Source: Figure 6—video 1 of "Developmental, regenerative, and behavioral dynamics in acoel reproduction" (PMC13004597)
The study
The authors describe the reproductive anatomy of the acoel worm Hofstenia miamia (a marine worm, considered a simultaneous hermaphrodite), how its reproductive organs grow and regenerate, and how adults lay eggs in the laboratory.

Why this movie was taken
It is part of the description of egg-laying behaviour, which has rarely been observed directly in acoels. A gravid adult was moved from a communal tank into its own well of a multiwell plate and filmed from underneath, so the camera looks at the ventral surface. The animal is unmanipulated and unstained; there are no fluorescent markers. The image is greyscale, taken with an infrared monochrome camera under a diffused ring of white LEDs. Single view: one worm in one well, with the curved well wall visible. Filmed at 1 Hz and played back sped up 2000x according to the caption; the exact real time between the frames in the file is not given. No clock or scale bar; fully grown adults in this culture can exceed 1.4 cm in length.

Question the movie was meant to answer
How does an adult worm lay its eggs, where do they leave the body, and what does the body do before and during laying?

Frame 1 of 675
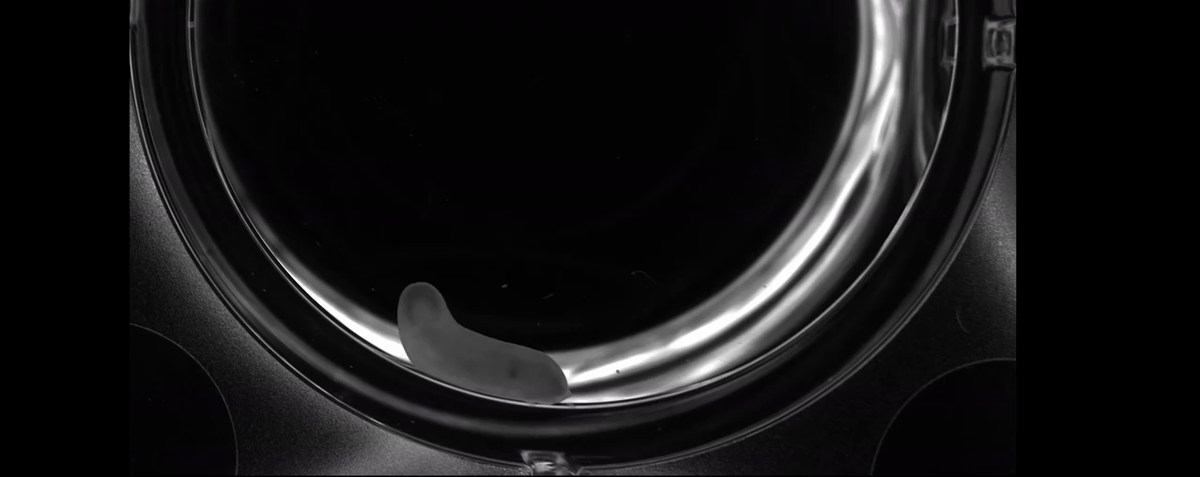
This gravid *Hofstenia miamia* is a soft-bodied acoel that carries both male and female gonads. It has no body cavity or hard skeleton, so muscle fibres running in several directions in the body wall and parenchyma reshape it, while epidermal cilia provide gliding. From other work, the mouth lies at the anterior tip and leads into a muscular pharynx. Oocytes grow among the other tissues, and ripe eggs collect in the central body. Acoels generally lack a true oviduct, and their eggs have been proposed to leave through the mouth, a female pore or a break in the body wall. Filming the ventral side asks which route this worm uses, and how its muscles move the eggs there.

For now the worm is intact and bent gently along the well wall, with no eggs evident beside it. The rounded end turned into the open well is probably the head, since a darker, ring-like outline inside it fits the pharynx; the opposite end, with its small point against the wall, would be the tail. The broad trunk fits a gravid animal, but its opaque tissue hides individual eggs. The dark spot toward the presumed tail could be gut contents or pigment. One frame cannot show whether the worm is resting or gliding, or whether laying has begun.

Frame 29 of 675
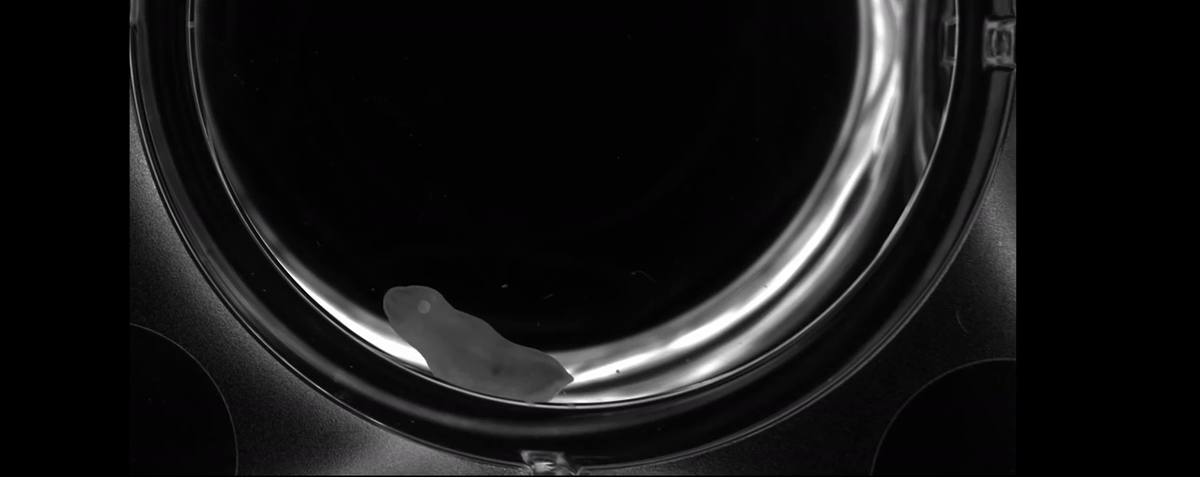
The worm has probably laid its first visible egg, and it did so with the front of its body. The trunk and tail stay braced at the wall while the head shortens and rounds up. A notch and a small bulge then form behind it, as expected if body-wall and parenchymal muscles squeeze the soft contents forward. Over the same period the ring taken as the pharynx becomes less distinct.

A pale, round body then appears beneath the middle of the head, about where the ring had been. As the head extends past it, this body stays almost fixed relative to the well, so it is more likely an egg already stuck to the floor under the ventral surface than one still carried inside. Its position favours exit through the pharynx and mouth, but the frames do not catch the passage itself, so a nearby ventral opening or rupture remains possible. The body wall looks intact afterward.

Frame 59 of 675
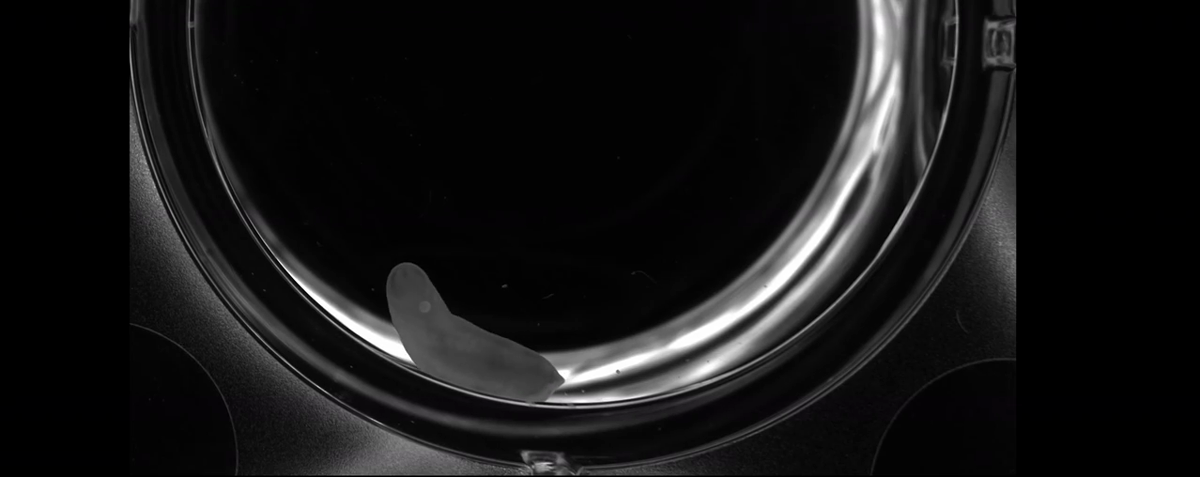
The worm stays over its first egg while muscles reshape and swing its front end; no second egg appears. The pale round body keeps the same place in the well while the head narrows briefly, turns from along the wall toward open water, then lengthens into a blunt lobe. The egg therefore now lies under the neck rather than mid-head. An egg still inside should have been carried along, so this strengthens the view that it is outside, resting on or stuck to the floor.

The trunk hardly travels, and its pointed tail end draws in only slightly, so most of the movement is bending and extension. Probably, circular fibres squeeze the head longer while longitudinal fibres on one side bend it. Low bulges along the open-water flank come and go, then smooth out. They could be shifting soft contents, perhaps moving another egg, or simply postural adjustment. The dark spot near the tail fades, as gut contents might if shifted deeper. No rupture is visible, but the egg's exit route remains unresolved.

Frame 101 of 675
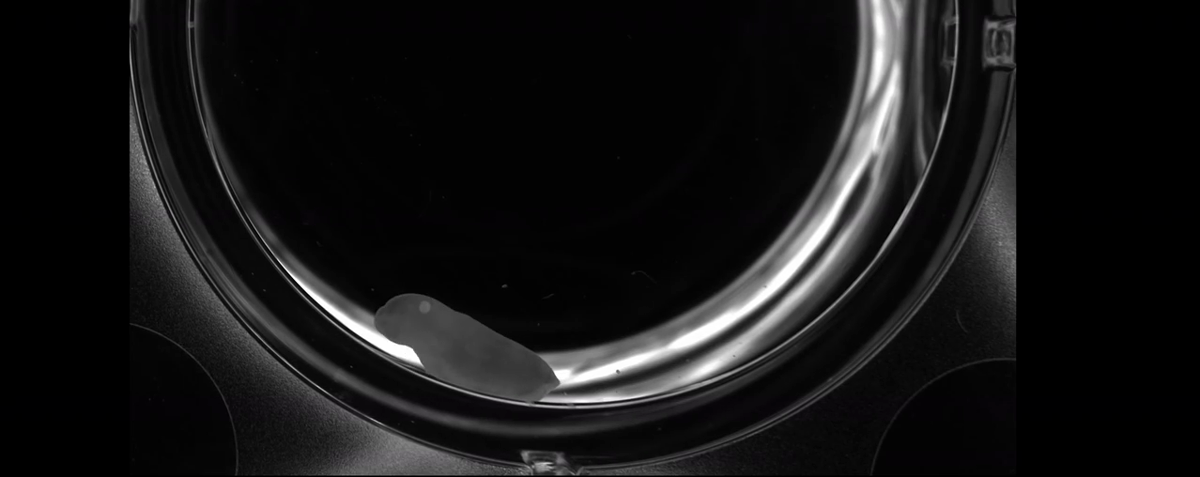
The worm sweeps its front end back and forth over the first egg, but no second egg appears. Three times the head swings from open water to lie along the wall (near frames 67, 91 and 101), and after the first two it swings out again. Between the first two sweeps it also lengthens and then shortens into a rounded knob. On the last sweep a notch deepens on the wall-facing side of the neck and the tip looks uneven. Longitudinal fibres on alternating sides probably bend the head, while the trunk and pointed tail, which barely travel, anchor it.

The first egg holds its place throughout and ends near the open-water edge of the neck, which further supports an egg attached to the floor. While the head is shortened, a dark arc shows in it, as at the start, and could be the pharynx bunching up. Shortening also accompanied the first egg's appearance, but here no egg follows, so these sweeps may be exploration of the site or simple repositioning. The exit route is still unseen.

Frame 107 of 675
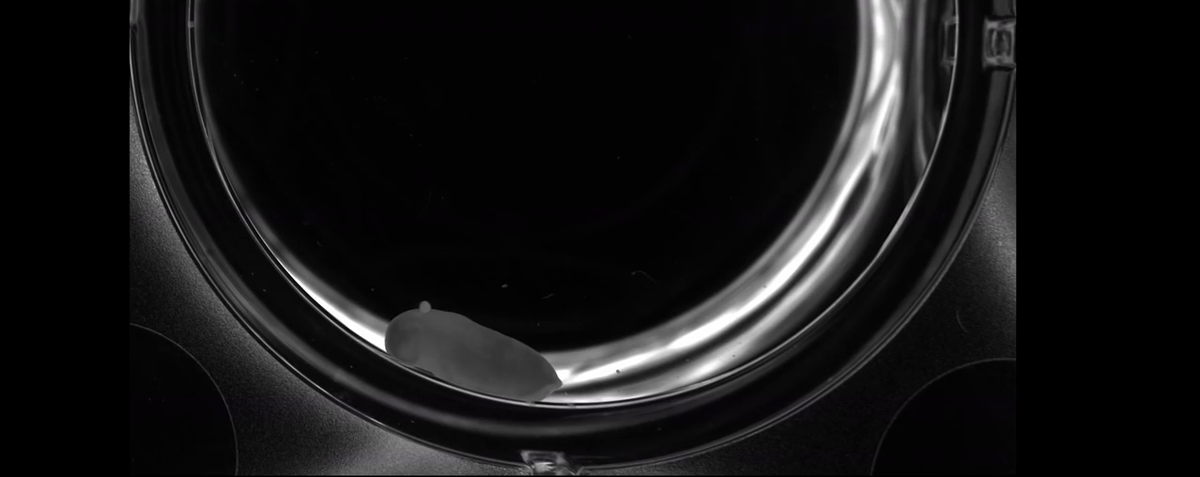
The worm draws its head back and presses it against the wall, leaving its first egg partly uncovered in the water. The egg keeps its place in the well while the head's open-water edge withdraws across it, so the worm is moving off the egg rather than pushing it out through that flank. This makes it very likely that the egg was already outside and stuck to the floor, probably by a sticky coat. Its outline stays round and compact, so it seems intact.

The head shortens and broadens, and the notch behind it narrows, then closes as the neck meets the wall. Longitudinal fibres on the wall-facing side probably contract to bend it there, with the nearly stationary trunk and tail as anchor. A faint rounded fold near the wall could be the pharynx or simply compressed body wall. No second egg is evident, and no tear shows where the first egg emerges from cover, though its original exit remains unseen.

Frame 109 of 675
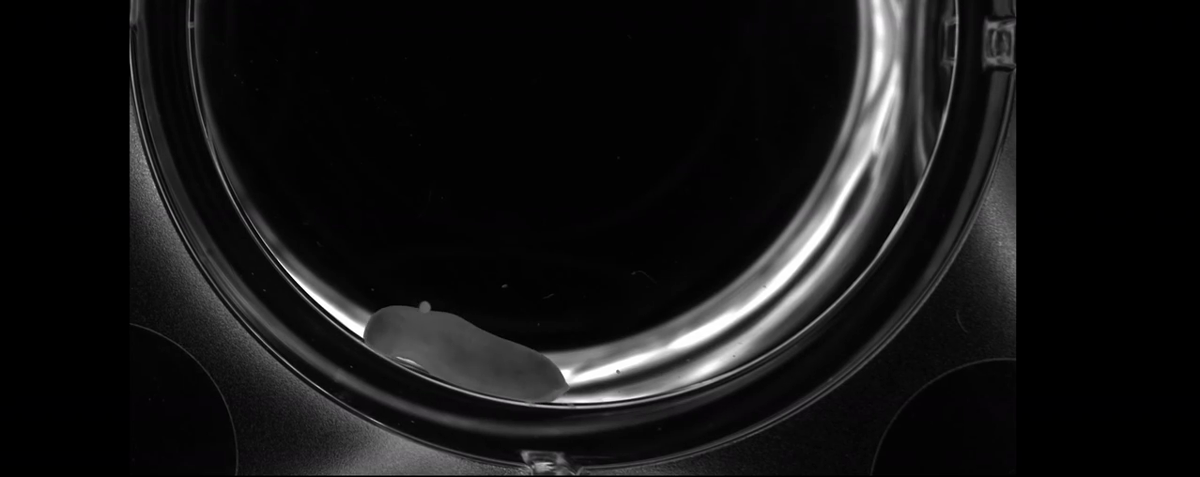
The worm re-extends after its contraction, sliding its head forward along the wall and leaving the first egg beside the neck. In this single step the head advances by almost two egg widths while the tail tip shifts the other way by less than one, so the body is stretching at both ends rather than gliding as a whole. Circular fibres probably squeeze the soft, nearly constant-volume tissue longer as longitudinal fibres relax, perhaps with cilia helping the head slide.

The egg keeps its place and round outline while the flank moves past it, again as expected for an egg fixed to the floor. A narrow gap reopens between neck and wall. The rounded fold near the wall blurs as the head stretches, but the dark arc around it stays in the head tip, so the fold could still be the inside of the pharynx as well as compressed body wall. No second egg appears, so the preceding shortening has not yet led to visible laying; it may have been preparation or simply repositioning.

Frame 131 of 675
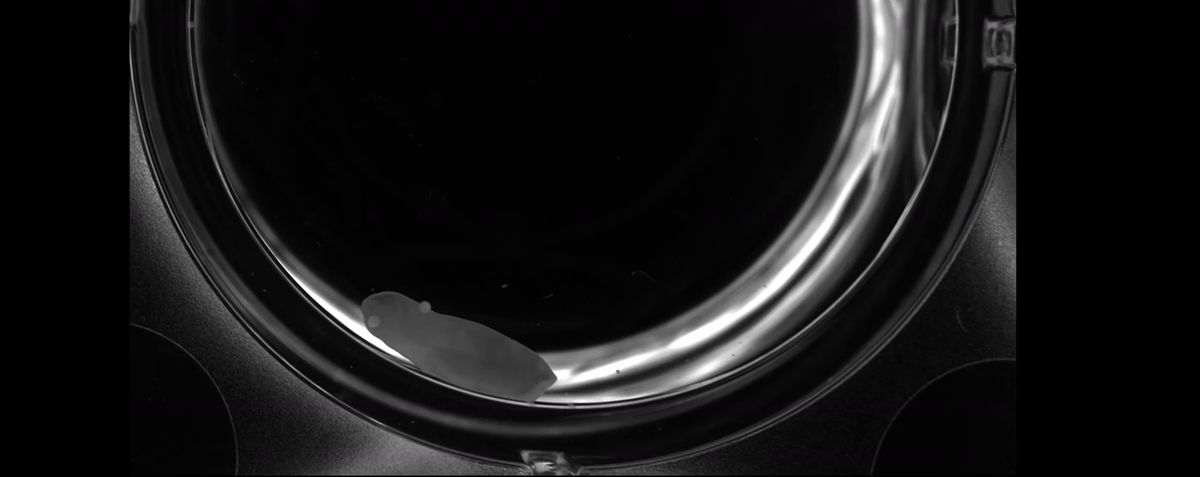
The worm is very probably laying its second egg, again under the head. The body first stretches, with the neck arched away from the wall and the dark arc in the head framing a broad pale area, as it did before the first egg. The body then shortens, notches form behind the head, and a small blurred patch appears at the head's wall side and sharpens into a sphere the size of the first egg. It keeps its place in the well while the head edge then shifts around it, so it has probably been set down on the floor. The blur fits an egg seen through tissue, perhaps in the pharynx, before release.

Release just behind the anterior tip strengthens the case for the mouth, though a nearby ventral opening isn't excluded and no tear shows. In *Hofstenia* the male gonopore also opens just behind the mouth (PMC12592216), so this view cannot separate the two by position alone. A bulge on the open-water flank and a pale crescent in the foretrunk come and go with the contraction as the tail draws forward. Body-wall muscles are probably pushing contents headward; the crescent could be another egg or a fold. The second egg lies well apart from the first.

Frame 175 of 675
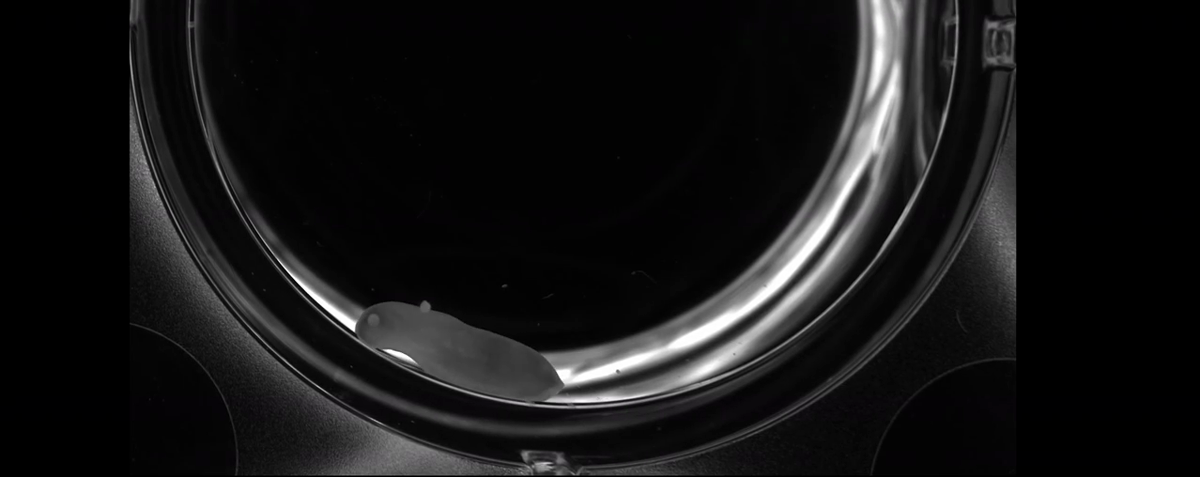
The worm has now confirmed its second egg as laid: its head pulls back and stretches out twice, while both eggs keep their places in the well and their distance from each other. On each retraction the head edge withdraws partly across the second egg, and on each extension it slides over it again. An egg still in the pharynx would travel with the head, so both are probably stuck to the floor.

The tail tip moves outward when the head extends and draws inward when it retracts, so the whole body is shortening and lengthening about a nearly fixed trunk. Longitudinal and circular fibres probably alternate in driving this. During the first shortening the flank bulges and faint pale patches appear in the foretrunk, perhaps eggs pushed close to the ventral surface, though folds are possible; they then fade. No third egg emerges. The head finally arches from the wall, and the darker tissue around the second egg could be the pharynx above it. The worm may be pressing the egg down, or moving its next one forward.

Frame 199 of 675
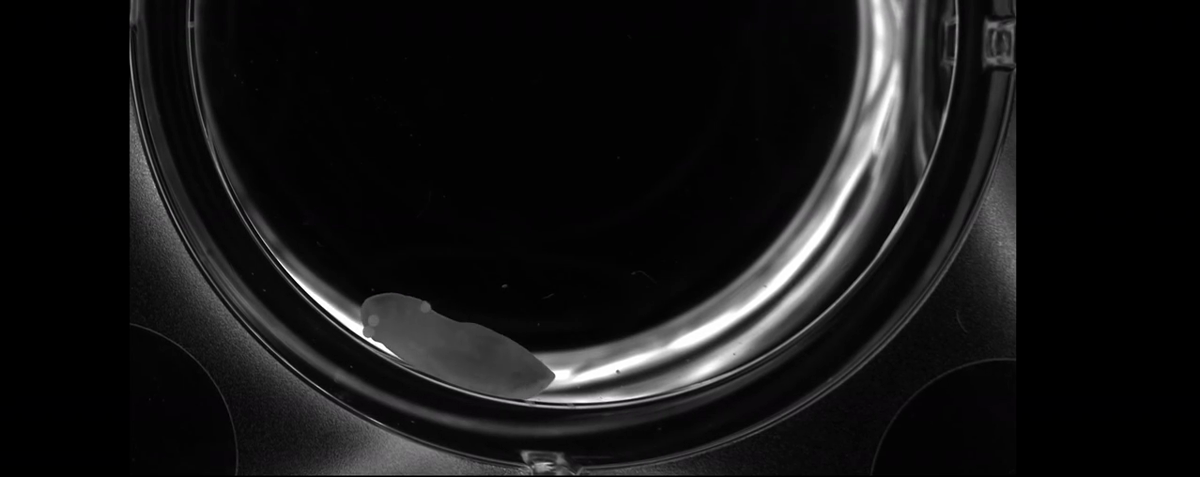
The worm very probably lays a third egg, this time almost touching the second. Its neck first arches further from the wall, then the body shortens, the open-water flank bulges and pale patches return in the foretrunk. Next, a hazy pale patch appears in the head on the wall side of the second egg and sharpens into a sphere. It then keeps its place while the head draws back and swings toward open water, leaving it partly exposed at the head's edge, so it has probably stuck to the floor.

This repeats the sequence seen with the second egg, supporting the idea that body-wall and parenchymal muscles push ripe eggs headward, although the patches could still be folds: they fade within a few frames as the egg sharpens. Repeated release under the head, with no visible tear, favours the mouth via the pharynx, but the opening itself remains unseen. Unlike the first two, these eggs lie side by side, perhaps starting a clutch.

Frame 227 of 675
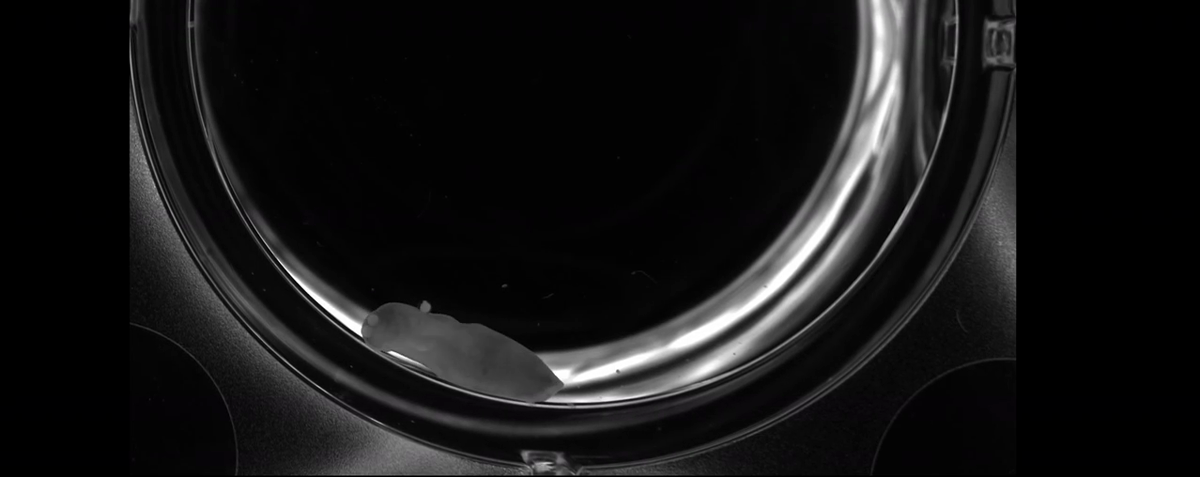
The worm confirms its third egg as laid, then brings its head back over the clutch. First the head shifts toward open water, leaving the third egg almost fully exposed beside the second. It then swings wallward and covers both. The two eggs keep their places and their contact throughout, so they are probably stuck to the floor. The worm draws away from the first egg too, leaving it outside the flank.

As the head returns, darker tissue gathers around the covered eggs and the neck arches from the wall, then partly relaxes. The dark area could be the pharynx placed over the eggs, perhaps pressing them down or lining up for another, though thicker contracted tissue would look similar. By the end the open-water flank is lumpy and pale streaks return in the foretrunk, as they did before the third egg. Muscles may be moving another egg headward, but no fourth egg is visible, and the exit opening remains unseen.

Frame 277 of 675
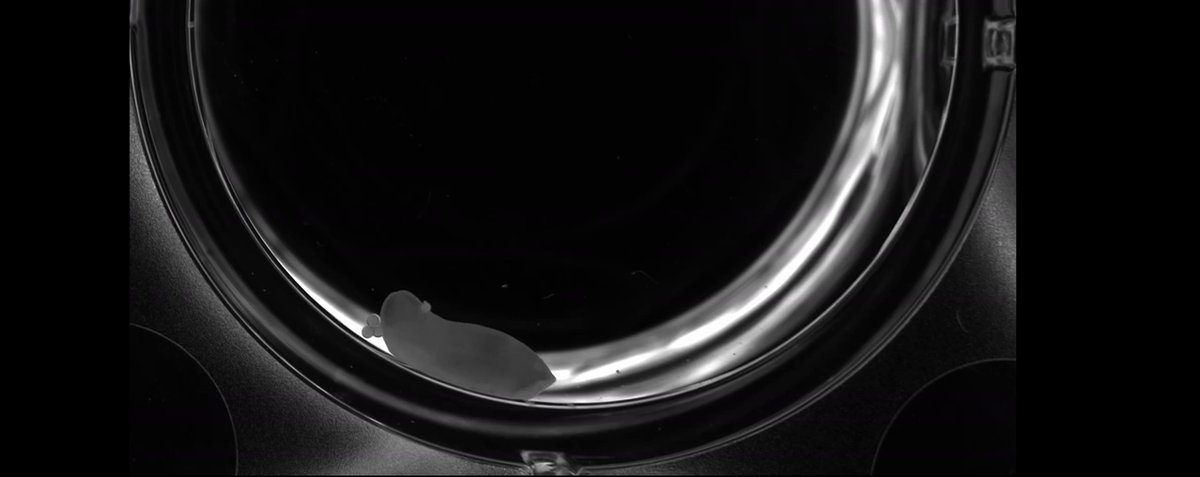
The worm has laid a fourth egg, adding it to the clutch: three eggs now sit in contact under and beside the head, with the first still apart at the neck. The head presses over the clutch, then draws back toward open water and uncovers a tight triplet. It slides over the eggs again, at times covering all three, and finally swings clear. The triplet keeps its arrangement throughout, so sticky coats probably hold the eggs to the floor and perhaps to each other.

The lumpy flank smooths and the pale foretrunk streaks fade as the new egg appears. That fits an egg pushed headward by body-wall and parenchymal muscles, though relaxing folds could do the same. Returning the head to one spot probably builds the clutch, and the later passes may press the eggs down. The exposed head tip shows no tear. A fourth release under the head further favours the mouth, but passage through it is still unseen.

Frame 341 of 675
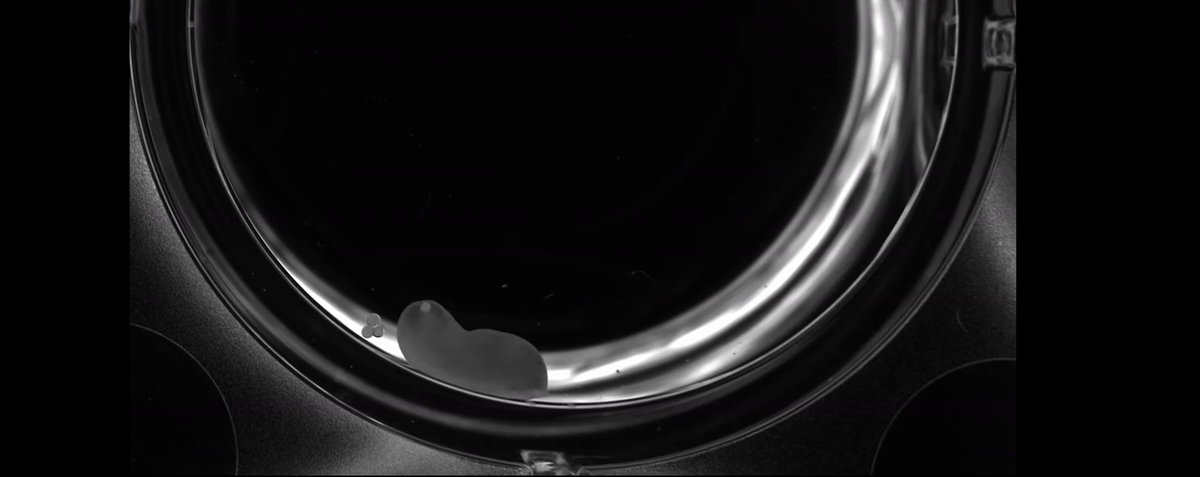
The worm revisits its eggs but lays no clearly visible new one. From open water its head comes back to the triplet three times: it slips partly over them, then lies against the wall beside them; later it stretches over all three; and last it rests only its edge on them. It draws clear after each visit. The final withdrawal is the strongest: the body shortens by about a seventh in one step, exposing the triplet and drawing the head over the first egg. All four eggs hold their places, so the head is moving across eggs fixed to the floor.

The tail loses its sharp point after the first visit and stays blunt, mostly with a small nub held at the wall, through the later reaches and withdrawals. Longitudinal fibres are probably shortening the worm from both ends, with the wall-side trunk as a loose anchor. A dark arc lies near the triplet, then around the first egg. This could be the pharynx working over each site, perhaps pressing eggs down or preparing to add one, though thickened contracted tissue is possible. Similar shortening came before earlier eggs but here releases none.

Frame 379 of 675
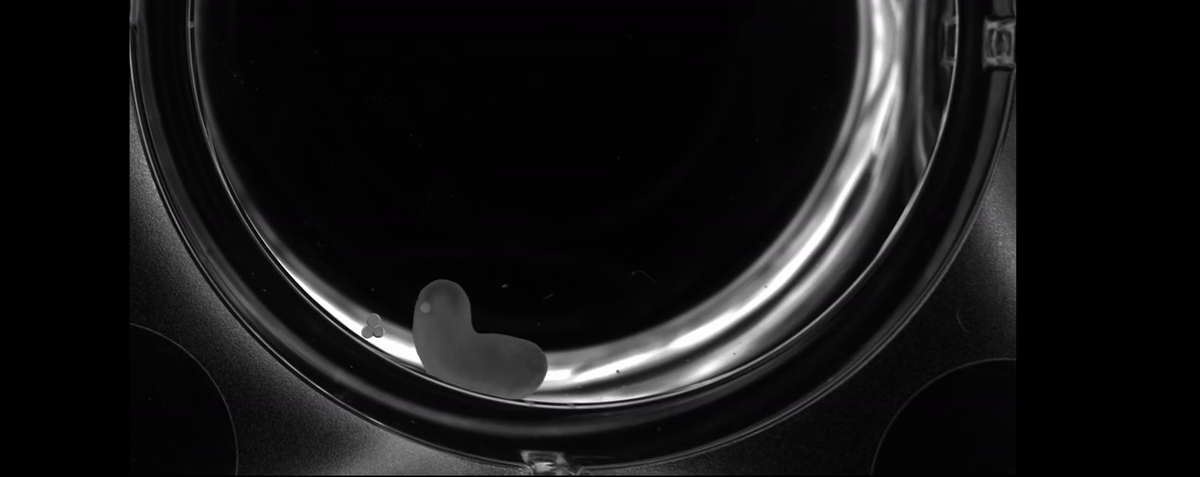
The worm is still working its front end around the first egg, but it adds no fifth egg. Twice it reaches along the wall until its head edge just meets the triplet, and twice it shortens back over the first egg, narrowing and pausing there the second time. Finally it bends sharply at mid-body and turns its head into open water. All four eggs hold their positions, as expected if they are stuck to the floor.

The sharp bend probably comes from longitudinal fibres contracting on the open-water flank. The tail stays mostly blunt with a small nub at the wall during the reaches and shortenings, then becomes fully round as the body bends. The nub is probably tissue held at a wall attachment that is let go for the bend.

In the raised head, a dark arc again frames a diffuse pale area, much as in the first frame. It is probably the pharynx region rather than an egg approaching the mouth, since it has no defined edge. No tear is visible.

